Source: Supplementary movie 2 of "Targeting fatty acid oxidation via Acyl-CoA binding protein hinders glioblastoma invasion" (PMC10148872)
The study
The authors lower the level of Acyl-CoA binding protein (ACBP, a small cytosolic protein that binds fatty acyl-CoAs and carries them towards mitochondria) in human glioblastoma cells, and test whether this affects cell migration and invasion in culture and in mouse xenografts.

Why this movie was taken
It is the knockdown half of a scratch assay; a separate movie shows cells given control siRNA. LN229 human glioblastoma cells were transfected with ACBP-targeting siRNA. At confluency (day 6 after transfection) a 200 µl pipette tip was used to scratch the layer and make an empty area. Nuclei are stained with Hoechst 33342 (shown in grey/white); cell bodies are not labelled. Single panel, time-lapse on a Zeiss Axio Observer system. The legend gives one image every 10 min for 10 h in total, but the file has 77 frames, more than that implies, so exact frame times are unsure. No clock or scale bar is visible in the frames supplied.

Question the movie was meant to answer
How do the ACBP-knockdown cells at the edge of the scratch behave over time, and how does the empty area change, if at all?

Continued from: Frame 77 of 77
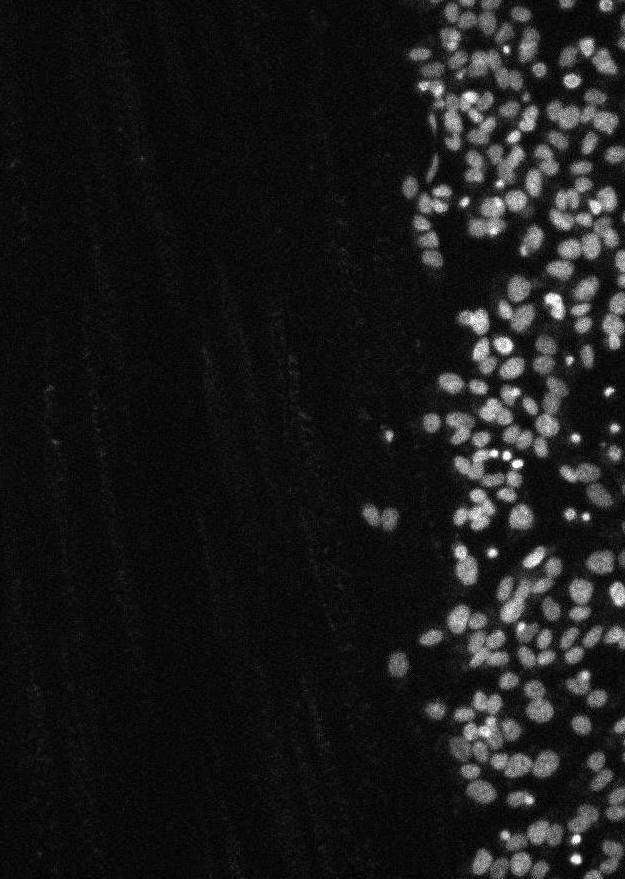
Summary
LN229 cells facing a scratch normally polarise, push out lamellipodia and pull their nuclei after them. ACBP promotes fatty-acid oxidation in glioblastoma (PMC11887670), so its loss might limit the energy or lipids that crawling uses. In this movie the knockdown cells still move. By frame 16 (about 2.5 h if frames are 10 min apart, less if all 77 span 10 h) a few edge cells creep outward while one slides over a diameter along the margin. By frame 41 (about 6.5 h) the margin has advanced on average only about one nuclear diameter, and it gains almost nothing afterwards; the lower leader has moved out about three diameters. By frame 62 (about 10 h) the mid-front leader is three to four diameters ahead of its starting row, but has also travelled about five diameters along the margin. Thereafter edge cells stall, slide or slip back. Condensed, Hoechst-bright bodies rise from a few early on to about 6 at frame 41, 14 at frame 62 and 22 at frame 77, when the foremost nucleus has condensed too. By the end, nuclei cover about a fifth to a quarter less of the sheet.

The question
The knockdown cells at the edge crawl slowly and unevenly, mostly as individuals with weak outward persistence, and the empty area shrinks only slightly. Frames 1 and 77 show that most of the gap is still open; frames 16, 41 and 62 show scattered leaders rather than an advancing sheet. The control movie adds the missing comparison: its margin advances about 2.7 nuclear diameters by frame 51, against 0.85 here, and its edge nuclei move outward two to five times faster over the first 32 frames. The pair of movies therefore supports slower gap invasion after ACBP knockdown, before widespread death appears in either. It remains one field per condition, and the control sheet starts with more nuclei, so greater crowding could help drive its advance. The opposite margin, cell bodies and protrusions are not visible.

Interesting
First, compact bright nuclei accumulate inside the sheet (frames 41–77), and a leader condenses in two steps (frames 69–77). The control fares worse: from about frame 63 its nuclei shrink together and the sheet breaks into clusters. So late death is not specific to ACBP loss. Light exposure with Hoechst is a plausible shared cause, since the dye and its near-UV excitation can harm cells depending on dose (PMC11468280), but failing culture conditions would look similar. I am confident that cells die, not of the cause. Caspase-3/7 and membrane-permeability reporters in control, knockdown and siRNA-resistant rescue cells, with and without illumination, would test this.

Second, knockdown edge cells often move along the margin, from as early as frames 10–23. Sideways movement is similar in size to that of control edge cells, while outward movement is much smaller early on. This suggests weak outward polarity rather than lost motor capacity; I am moderately sure. Stalling after frame 57 is less informative, because control cells then also stop advancing. Tracking nuclei for speed and persistence separately, with a live actin reporter, would distinguish these.

Third, the paired nuclei in the gap drift less than a diameter along the margin, return, and stay together throughout, though free space surrounds them. They could be a binucleate cell or two poorly motile daughters. I am confident they barely migrate, but not of their identity. A membrane label would settle it.

